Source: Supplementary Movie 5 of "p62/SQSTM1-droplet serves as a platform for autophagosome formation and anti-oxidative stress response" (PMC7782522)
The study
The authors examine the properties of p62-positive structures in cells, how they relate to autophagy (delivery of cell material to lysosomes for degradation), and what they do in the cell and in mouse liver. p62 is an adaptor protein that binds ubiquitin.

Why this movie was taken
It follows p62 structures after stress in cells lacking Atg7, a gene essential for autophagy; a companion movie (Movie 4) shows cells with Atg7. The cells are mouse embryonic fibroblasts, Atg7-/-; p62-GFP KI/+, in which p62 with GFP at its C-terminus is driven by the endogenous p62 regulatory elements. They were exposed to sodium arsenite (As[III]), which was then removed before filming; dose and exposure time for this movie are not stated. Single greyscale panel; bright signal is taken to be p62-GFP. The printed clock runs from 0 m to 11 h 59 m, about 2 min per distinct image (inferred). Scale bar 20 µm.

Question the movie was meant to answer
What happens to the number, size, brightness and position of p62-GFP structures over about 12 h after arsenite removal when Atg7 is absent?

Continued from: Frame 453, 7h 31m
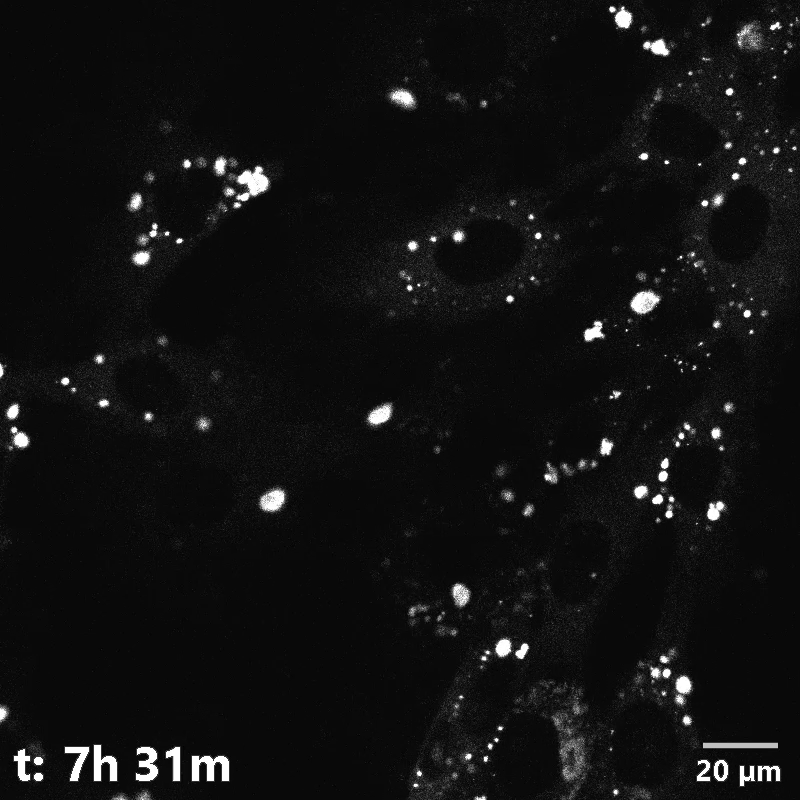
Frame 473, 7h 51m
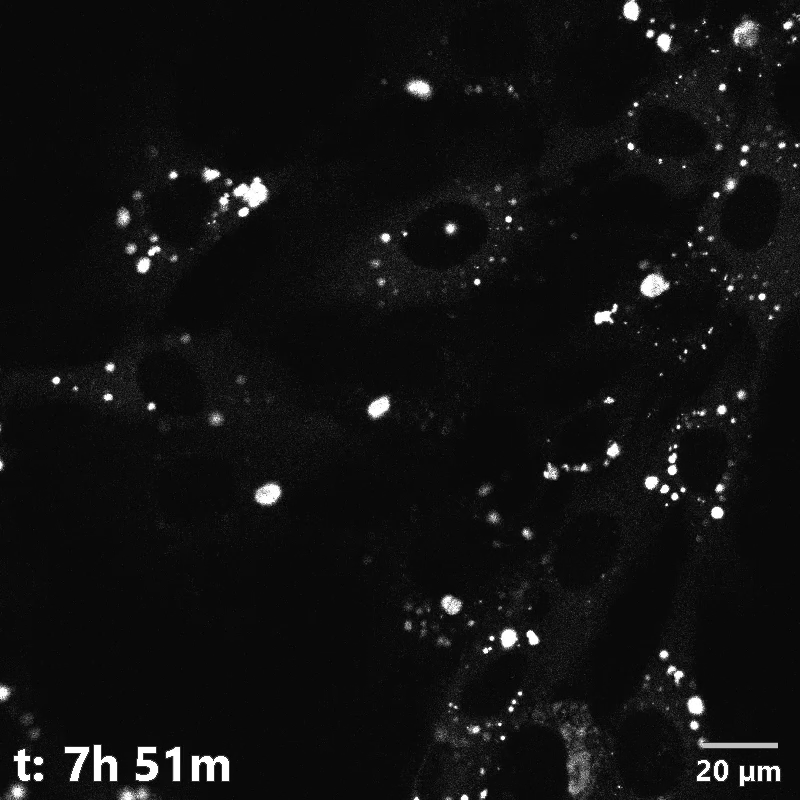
The Atg7-deficient cells still keep their p62 load, and in the central upper cell the nucleus now slides past one of its bodies. That probable nucleus moves about 9–10 µm and most surrounding bodies travel with it, but a round body first seen near its edge shifts only about 2 µm and ends up within the nuclear outline. It therefore probably lies in cytoplasm above or below the nucleus, perhaps held back there. p62 is known to enter nuclei, so an intranuclear body is possible, but simple nuclear rotation would not bring it closer to the centre.

In the lower group, the weak, oval mass, apparently the former rod, becomes nearly round, strengthening the case for slow viscous relaxation, although tilting remains possible. The intense irregular body in the right-hand cell instead shows a thin arm and stays irregular, consistent with a stiffer assembly or small bodies stuck to it.

The left-hand cell's probable nucleus advances another 6 µm or so, while the outermost bodies there leave the field, so their loss is not clearance.

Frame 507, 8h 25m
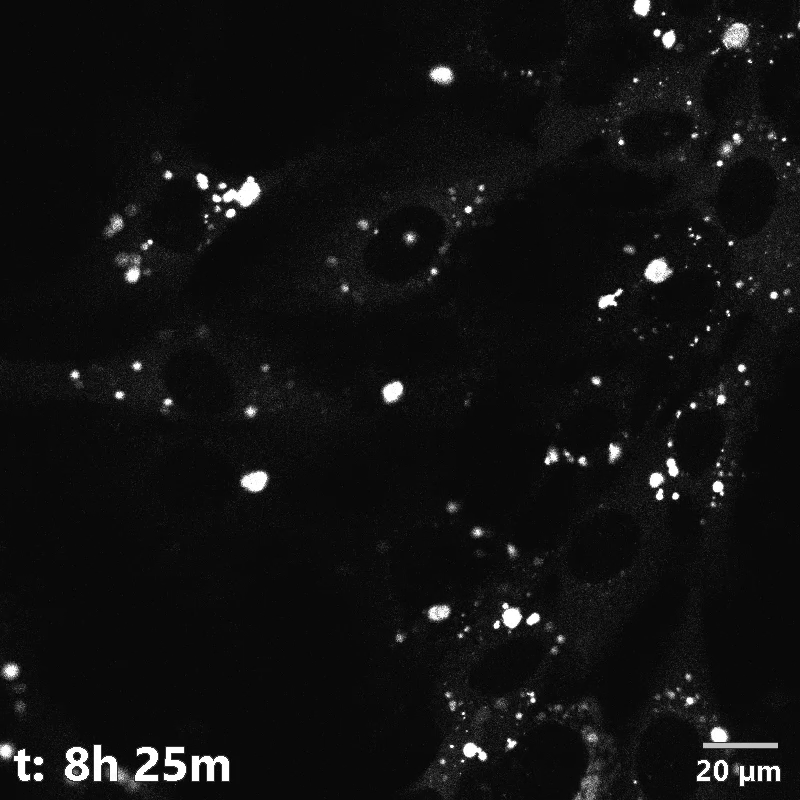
The Atg7-deficient cells still keep their p62 load, and the body inside the central upper cell's nuclear outline now travels with the nucleus. That probable nucleus moves about 12 µm, and the body keeps almost the same position within it throughout, while surrounding cytoplasmic bodies shift by differing amounts. This weakens the earlier idea of a body held back in overlying cytoplasm: an intranuclear body, or one lodged in a nuclear fold, now fits better, although one optical plane cannot prove it.

In the lower group, the weak mass that was once a 13 µm rod stays compact, at roughly 6 by 4 µm. It becomes slightly more oval from about 8h 7m, with a hint of two lobes, but does not return to a rod. The shortening therefore lasted for most of an hour while the body moved and turned, which favours real viscous relaxation over a tilted view; the slight lobing could reflect incomplete relaxation or cytoplasmic deformation.

Near the lower border, a bright body enters the field with its cell, so it is not new assembly. The left-hand cell carries its bodies forward with its nucleus, by about 7 µm.

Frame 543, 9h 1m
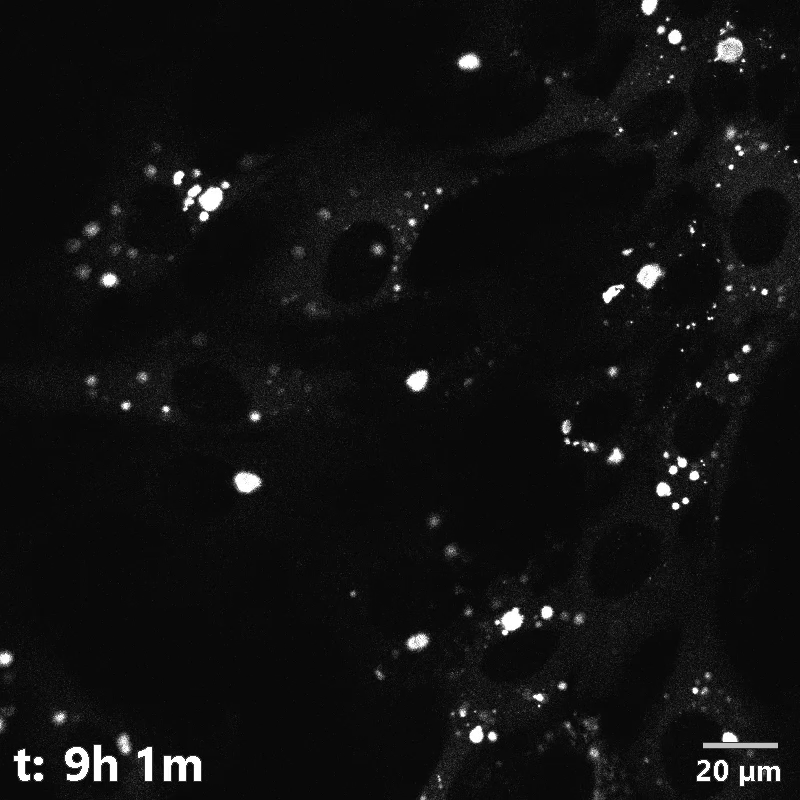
The Atg7-deficient cells still retain their p62 load; large bodies persist as their cells move. The central upper cell's probable nucleus advances about 13–14 µm and becomes more upright, but the body within its outline travels only about 9 µm, lagging mainly after about 8h 43m and ending nearer the trailing edge. The earlier fixed position therefore did not last, which weakens the case for a tightly held intranuclear body: nuclear turning or deformation could displace one, while a body above or below the nucleus could simply lag. Smaller bodies line up behind this nucleus as cytoplasm narrows there, probably because the cell's rear is retracting. Leading-side bodies weaken and blur together, which fits leaving focus better than degradation.

In the lower group, the former rod moves nearly 10 µm yet keeps a steady oval, about 6 by 4 µm, with unchanged signal. It behaves as one cohesive body; if it is still relaxing, it does so slowly. The near-spherical body becomes lobed, probably because small neighbours cling to it without merging. In the right-hand cell, the separated pair draws closer again, from about 15 to 11 µm, still unmixed.

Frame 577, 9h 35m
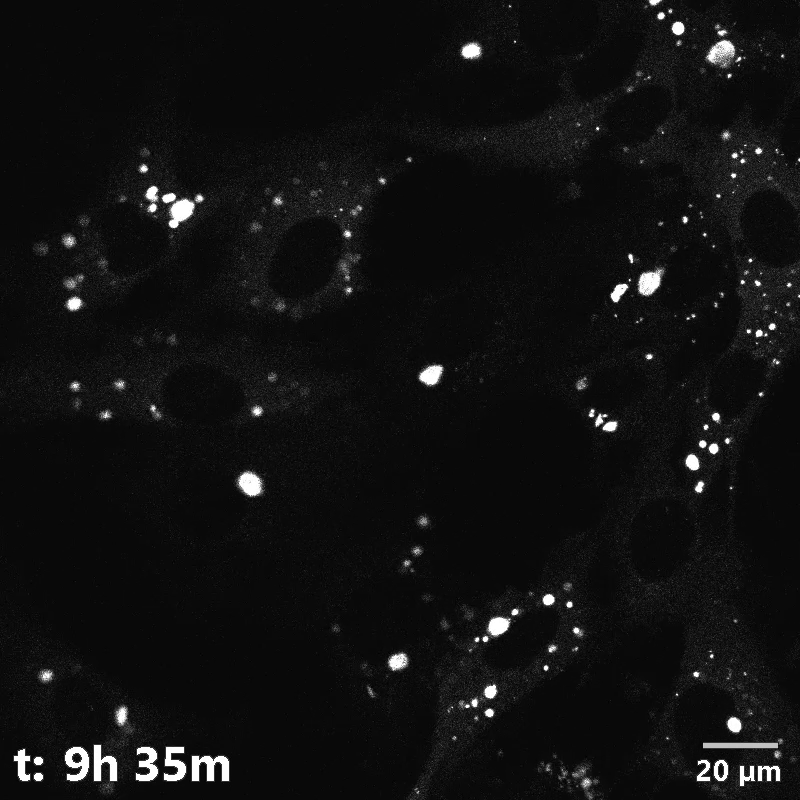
The Atg7-deficient cells still retain their p62 load, and cell movement moves large bodies both out of and into nuclear outlines. In the central upper cell, the probable nucleus advances about 14 µm, but the body within its outline slips toward its trailing edge, and by 9h 35m none remains inside. It probably joined the bodies lining the rear edge, though defocus prevents certainty. This argues against the earlier intranuclear reading and favours cytoplasm above or below the nucleus. At lower right the reverse happens: the large round body, earlier part of the lower group's outer cytoplasmic cluster, lies at the edge of its cell's nucleus until about 9h 13m, then ends inside the outline by 9h 31m. It too probably lies over, under or in a fold of the nucleus.

In the lower group, a nucleus and the cluster above it move together by about 11 µm, consistent with bulk carriage, while two small bodies in the cluster come to touch. The nearby bead row compacts from roughly 13 to 6 µm with pieces still distinct. The lobed, formerly near-spherical body becomes a smoother oval by about 9h 19m; its small neighbours may have detached, been absorbed or tilted out of view. The right-hand pair closes to about 8 µm, still unmixed.

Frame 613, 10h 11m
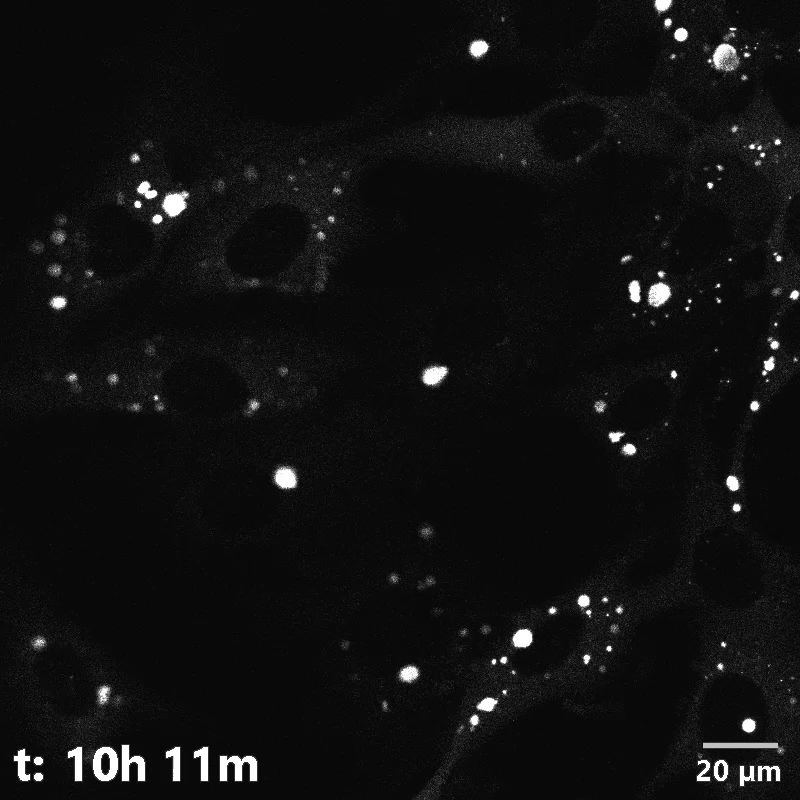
The Atg7-deficient cells still retain their p62 load, and changes in cell shape now both scatter and gather their bodies. On the right, as a nucleus moves about 19 µm, cytoplasm beside the cell-free area narrows and its cluster strings out into a file. One gap widens steadily from about 5 to 21 µm while an adjacent pair stays about 7 µm apart. This uneven spreading fits cytoplasmic stretching better than loss of p62.

The lower group's central cell does the reverse. As its nucleus advances about 7 µm, bodies behind it crowd together by 9h 47m, then become one elongated body and a smaller neighbour. Squeezing into the narrowing tail could drive contact or coalescence, though saturation hides boundaries. The large oval body beside that nucleus rounds up, consistent with relaxation, shedding neighbours or tilting.

The right-hand pair closes to about 7 µm, still unmixed. Behind the central upper nucleus, rear bodies fade, probably by leaving focus; the ragged patches near the lower border leave the field, so neither loss shows degradation.

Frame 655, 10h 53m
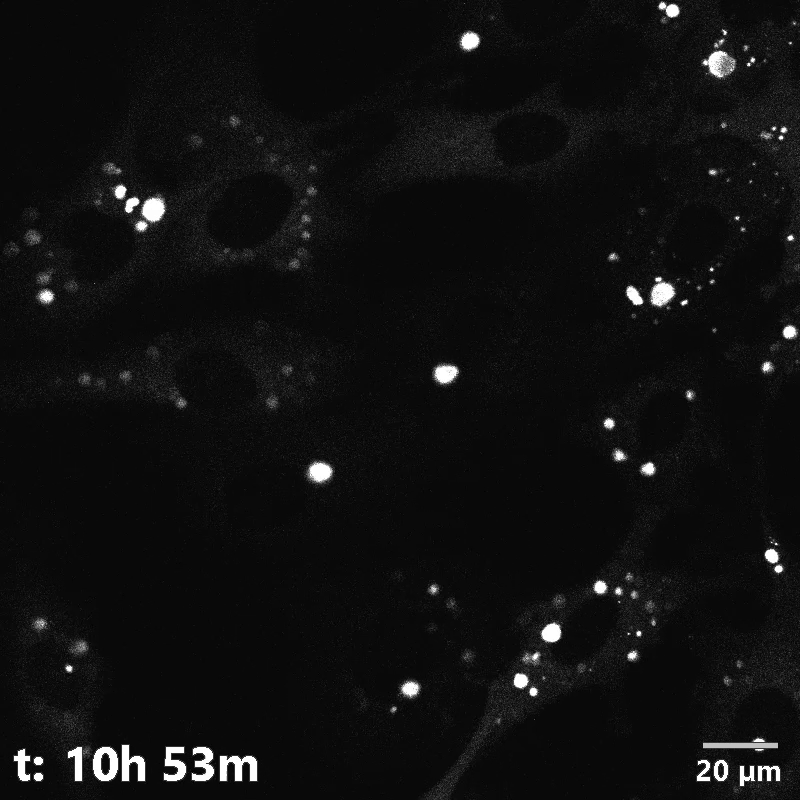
The Atg7-deficient cells still retain their p62 load, and one assembly now rounds up like a slow, viscous droplet. In the lower group's central cell, the elongated body in the tail passes through a wedge shape by about 10h 25m, is nearly round by 10h 39m and stays so. That supports coalescence or relaxation after squeezing, although tilting and saturation remain alternatives. Its small neighbour swings round it without merging, so contact alone still does not ensure fusion. Both follow the nucleus, which advances about 10 µm, as does the large round body beside it.

In the cell above this group, a close pair separates from about 5 to 8 µm as bodies spread around the nucleus. On the right, the lower pair in the file travels over 20 µm while its spacing falls from 7 to 4 µm, so the stretching there has eased locally.

Behind the central upper nucleus, weak bodies reappear as a beaded arc, supporting defocus rather than degradation for their earlier fading.

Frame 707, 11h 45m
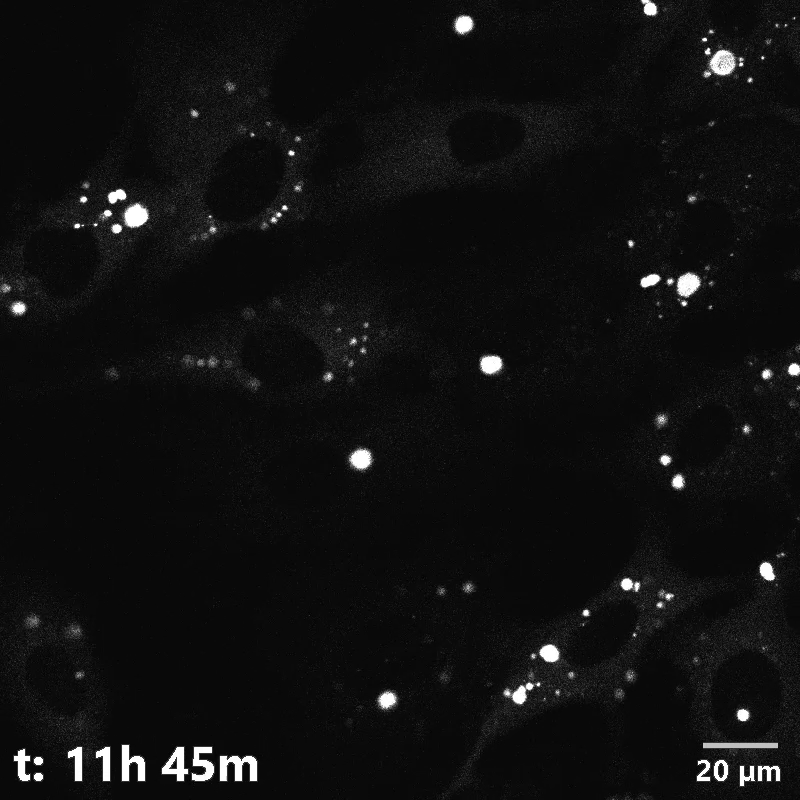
The Atg7-deficient cells still retain their p62 load nearly 12 h after arsenite removal, with no clear clearance. Around the central upper nucleus, weak bodies sharpen into small, bright beads, mostly after about 11h 19m. Bodies in two nearby cells sharpen too, so a shared change in focus explains this better than new assembly.

In the lower group's central cell, the nucleus advances about 4–5 µm while its large round body falls back, roughly 10 to 15 µm from the nuclear centre. Correction: the round body in the tail is lobed or elongated again by 11h 27m, so its rounding was not secure evidence of coalescence; small neighbours probably cling to it.

Two isolated large bodies move 11–12 µm in parallel, beside faint cytoplasm and dim nuclear outlines, so thin, spread cells occupy most of the supposedly cell-free gap. At lower right, a large body still lies within a nuclear outline. It slid across that nucleus's edge from the cytoplasm more than two hours earlier, so it probably sits above, below or in a fold of the nucleus rather than having formed inside. The right-hand pair separates again to about 10 µm, still unmixed.

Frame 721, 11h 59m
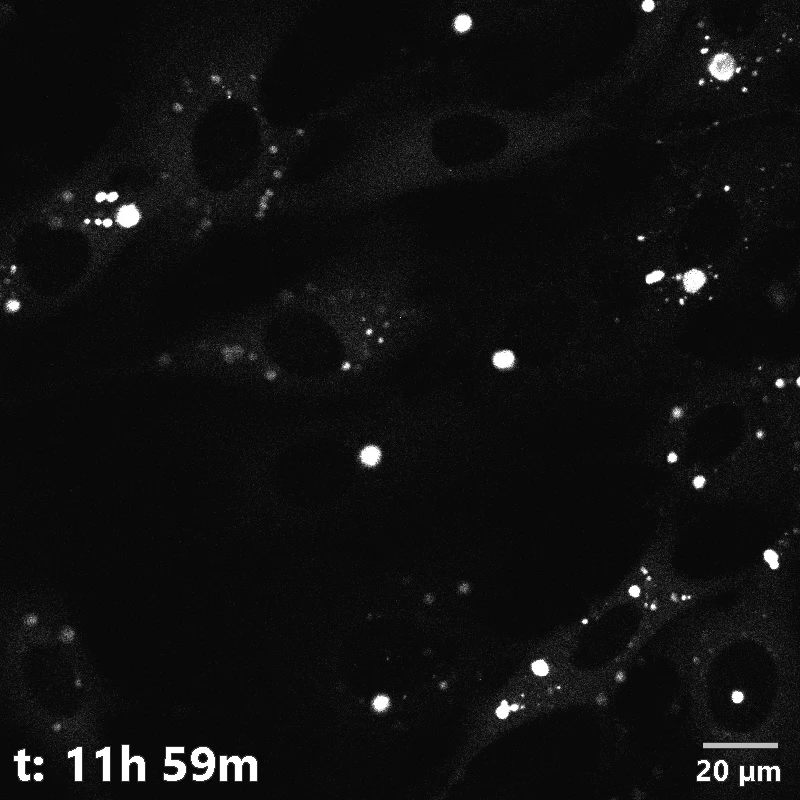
The Atg7-deficient cells end the movie still holding large, bright p62 bodies, and cell movement continues to redistribute them. In the lower group's central cell, the nucleus barely moves while its large round body and the lobed body in the tail travel about 5 µm away from it. The falling back noted earlier is therefore not just a lag behind an advancing nucleus: cytoplasm is probably stretching or flowing toward the tail. The tail body still has small neighbours clinging to it.

The body within the lower-right nuclear outline moves about 5 µm as the nucleus advances 2–3 µm, so it is not rigidly held, as expected for one lying over or under the nucleus. Around both upper nuclei, which move about 7 and 11 µm, beads weaken and blur, probably leaving focus again. The right-hand pair stays about 10 µm apart.

Over 12 h, p62 gathered into larger, long-lived bodies. Smaller bodies in the field became fewer in the last hours, through some mix of leaving the field, defocus, absorption or slow loss, but the dominant bodies kept their signal. In the companion film, cells with Atg7 lose nearly all their bodies by this time and keep only a few bright ones. The contrast supports Atg7-dependent autophagy as the main way out, although that is one field of each genotype.

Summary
P62 self-assembles and binds ubiquitinated protein, gathering it into bodies that autophagy normally helps remove. In these Atg7-deficient fibroblasts that exit is blocked. At 0m the cells are drawn together around empty gaps and hold many fine puncta, some brighter bodies and several large, weak masses. Over roughly the first 4 h the number of countable bodies barely changes, but bright ones about double and their area rises nearly sixfold, so added p62, from recruitment or new synthesis, matters more than coalescence alone.

From about 3–4 h the cells flatten and spread: the area with detectable cytoplasm more than doubles by 9 h, filling much of the gap. Changes in cell shape squeeze bodies around nuclei, string them into files and pull them apart, and many contacts between bright bodies are reversible. Meanwhile the large, weak masses compact, brighten and round up, and they become most of the dominant bodies seen at the end. In the clearest case two weak masses join at about 4h 50m into a rod 13 µm by 3 µm, which shortens and thickens to about 6 by 4 µm by 8 h and is nearly round, about 4.7 by 4.2 µm, at 11h 59m, without losing signal.

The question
The movie answers this largely. Without Atg7, bright bodies increase in number, size and brightness until about 4–5 h, remain abundant to about 8 h, then fall in number by roughly half by 12 h. That late fall comes from smaller bodies, and cells leaving, defocus, absorption and slow loss cannot be separated. Seven followed dominant bodies, about 5–7 µm long, keep their signal over the last 5 h and hold a growing share of the total. Bodies often sit near nuclei but move with the cytoplasm. In the companion film of cells with Atg7, bodies brighten modestly for the first hour, then fall by about 85–95% by 12 h. This fits Atg7-dependent removal, though it is one field of each genotype, and those cells are already spread and more crowded at 0m. Total p62 cannot be read off, because one plane is imaged and bright signal saturates; a pre-arsenite frame is needed to identify older bodies.

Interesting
First, the weak masses behave like very slow, viscous droplets. The rod takes hours to round up, whereas liquid droplets usually do so in minutes or less, and its signal rises by nearly half by 8 h as it compacts, so it probably also recruits p62. Shortening with widening over hours makes tilting unlikely; I am fairly sure of the change, less of the cause. In other work, p62 droplets are round, fuse and recover after bleaching (PMC5939046), and low circularity is taken as a sign of gels (PMC10350833). Photobleaching recovery at successive times, with unsaturated z-stacks and ubiquitin labelled, could test this.

Second, the right-hand pair separates and approaches repeatedly for hours without merging. Its weak member brightens and rounds like the other weak masses, while its intense member stays irregular for hours and is only smoother at the end. Two kinds of p62 assembly, differing in stiffness, age or cargo, may coexist in one cell; a surface coat or separation in depth could also prevent fusion. I am moderately sure they do not mix. Three-dimensional imaging and electron microscopy could distinguish these.

Third, early assembly looks alike with and without Atg7 and only later removal differs, so the bodies probably form as part of the stress response itself rather than from the autophagy block. Confidence is moderate; more fields, with cells filmed from before arsenite, would settle it. Bodies seen within nuclear outlines are not good candidates for intranuclear p62: the one at lower right slid in from a cytoplasmic cluster, and the one in the central upper cell slipped out.

